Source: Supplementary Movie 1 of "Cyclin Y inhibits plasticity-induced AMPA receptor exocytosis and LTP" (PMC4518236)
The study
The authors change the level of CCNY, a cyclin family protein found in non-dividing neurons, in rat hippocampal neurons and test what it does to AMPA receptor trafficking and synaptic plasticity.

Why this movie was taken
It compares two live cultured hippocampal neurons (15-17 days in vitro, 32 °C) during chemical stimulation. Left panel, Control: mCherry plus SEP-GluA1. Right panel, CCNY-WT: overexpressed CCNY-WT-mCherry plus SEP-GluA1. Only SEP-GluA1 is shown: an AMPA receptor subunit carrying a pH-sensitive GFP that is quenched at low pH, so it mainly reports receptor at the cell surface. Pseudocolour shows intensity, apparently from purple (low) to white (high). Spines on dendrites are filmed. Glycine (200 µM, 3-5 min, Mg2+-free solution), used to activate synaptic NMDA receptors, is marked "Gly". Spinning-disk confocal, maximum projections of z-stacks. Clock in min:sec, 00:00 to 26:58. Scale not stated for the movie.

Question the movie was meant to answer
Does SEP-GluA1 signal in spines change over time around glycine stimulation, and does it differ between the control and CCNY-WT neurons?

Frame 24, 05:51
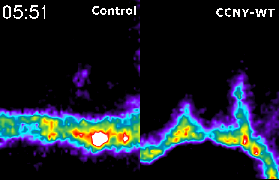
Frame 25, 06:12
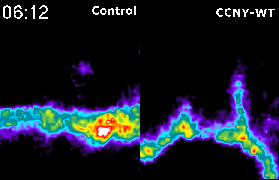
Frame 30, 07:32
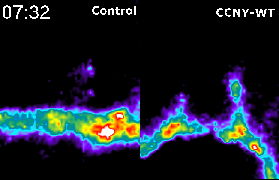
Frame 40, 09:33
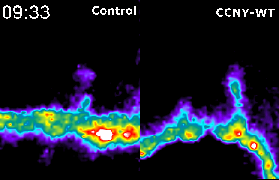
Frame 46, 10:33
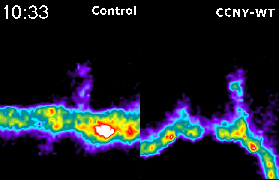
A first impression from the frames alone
The post-glycine gain starts as a bump continuous with the shaft, extends into the neck, then separates as a punctum. Seen: no bump at 07:32; one on the shaft at 08:22, a filled lower neck at 09:03, a brighter nub at 09:33, and a punctum with weaker signal beneath it at 09:43 and 10:13. A rise spreading from the shaft differs from receptor appearing in the head. Inference: shaft receptor may have moved in, or a near-neutral ER or carrier element may have entered the neck and parked there. Established: ER can enter spines, and SEP fluoresces in near-neutral compartments. This could make the key 'surface delivery' signal partly organelle entry.

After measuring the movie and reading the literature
Receptor glow creeps from dendrite into spine neck
In the one control spine filmed, the new AMPA receptor signal after chemical stimulation first appears as a bump at the dendrite's edge, shifts outward over about a minute, then parts from the dendrite as a bright dot that stays in the neck and does not reach the tip; what carries it there was not tested.

What carries the signal cannot be told from this file: there is no acid wash, ER marker, mCherry channel or raw z-plane. What can be told is where the signal appears and how it shifts, in one control spine.

The neck of that faint spine is almost dark before and during glycine. I decoded the pseudocolour, registered the shaft and made a kymograph. The first reader's sequence is real. About two and a half minutes after glycine is removed, a bump stands out at the spine base by 7-16 px in every frame from 33 to 40, against at most 1.8 px in the 31 frames before. Boxes elsewhere on the shaft do not rise comparably. Its peak then lies 3, 10, 13 and 16 px from the shaft in successive windows, and a dark gap opens at frames 41-42. A punctum brightening at its final place explains little of the early frames (R2 0.09-0.26); the same spot shifted outward explains more (0.57-0.90). The pace is about 3 nm/s, on an inferred scale.

Several measurements speak against a single tidy packet. The dot steps back at frames 43-50. Neck signal falls by a quarter after separation, then rises; about 80% of its late gain was present at entry. The head brightens briefly too, one frame before the bump. No depletion was found in the shaft. Objects within about 0.3 µm of the shaft cannot be resolved from it, so the bump need not be continuous membrane.

Movement of pre-existing receptor signal, by any route, is my leading reading at about 0.45, and an organelle in particular about 0.2. ER enters spines after NMDA receptor activation, and shaft SEP-GluA1 dimming has been attributed to ER acidification, though bleaching could explain the dimming here. Outgrowth of a stub or new spine (0.30) and repeated fusion near the neck base (0.18) remain serious rivals.

Repetition is weak: the full sequence in 1 of 6 protrusions, gradual outward filling in one shCCNY spine, nothing in four. One of two further control examples, in stills, shows a joined bump and then a punctum.

Fig. 4a prints the joined and separated stages of this spine, but the paper reads the gain as exocytosis in spines and plots whole-spine intensity. The candidate routes are known. What is left as new is the ordered sequence in one spine, useful mainly as a caution about where 'spine' signal sits.

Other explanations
(1) Structural outgrowth: a stub, a new small spine or a swelling of the spine base, drawn by membrane SEP; the punctum would be its head. For: begins as a filled bump; the peak drifts sideways (x 83 to 88); the shCCNY spine visibly lengthens; ER or packet not needed. Against: a faint neck and head already stood here and the spot stays beside or within them. Needs the unshown mCherry channel. About 0.30.
(2) Exocytosis at the shaft or neck base, possibly repeated, then spread and trapping (the authors' framework). For: neck signal jumps within f32-36, no source depletion seen, neck signal later fluctuates and grows, head rises too. Against: one fusion should be brightest at once and spread, not advance and sharpen; frames 10 s or more apart could hide several. About 0.18.
(3) Another structure or process in the maximum projection. Whole-field drift and focus are unlikely (registration; shaft flat at 91-95 in f32-50; slid-box control), but an object crossing in z cannot be excluded. About 0.06.
(4) Noise, splice or display artefact: no repeated frames (minimum frame difference 5.1); the change is local and lasts about 95 frames. Below 0.01.

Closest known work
Nearest, PMC6218485 (opened): cLTP imaging of SEP-GluA1; weighs surface lateral movement against fusion as sources of spine signal, and warns that shaft SEP-GluA1 dims during cLTP, presumably by ER acidification. Same probe and same question. Left as new: the ordered bump, advance and separation in the neck, in one spine; not described in the passages read.
PMC6193507 (opened; review by the source paper's senior author): lateral diffusion, myosin V-driven recycling endosome entry, and spine insertion that can stay near its site; the routes, not this sequence.
PMC7546627 (opened): ER enters active spine heads or necks, attracted in 8 of 10 potentiated spines; ER marker, no receptor.
PMC4237958 (opened): NMDA receptors drive ER growth in cultured spines within 10 min; no GluA1.
PMC11326776 (opened): GluA1 vesicles confined near stimulated sites, model of recruitment at the spine base.
PMC5624785 (opened): spine-apparatus and recycling-endosome markers in or at the base of spines.
PMC10400899 (opened): review of SEP exocytosis imaging.
Makino and Malinow 2009, Patterson 2010, Yudowski 2007, Wang 2008 and Kennedy 2010 are known to me here only as cited in these reviews.

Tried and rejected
Fixed-site brightening: rejected for f33-40 by template fit, but not distinguishable from movement after about f56. Whole-field drift, focus or shaft brightening: not supported. One conserved packet: not supported, neck signal falls by a quarter and recovers. Shaft depletion beneath the bump: none found, weak test. A steady outward march after separation: not supported, the peak steps back at f43-50. Single-frame edge readings above 19 px from f61 are threshold jumps onto the detached punctum. Not possible here: acid wash, ER marker, bleaching, raw z-planes, mCherry.

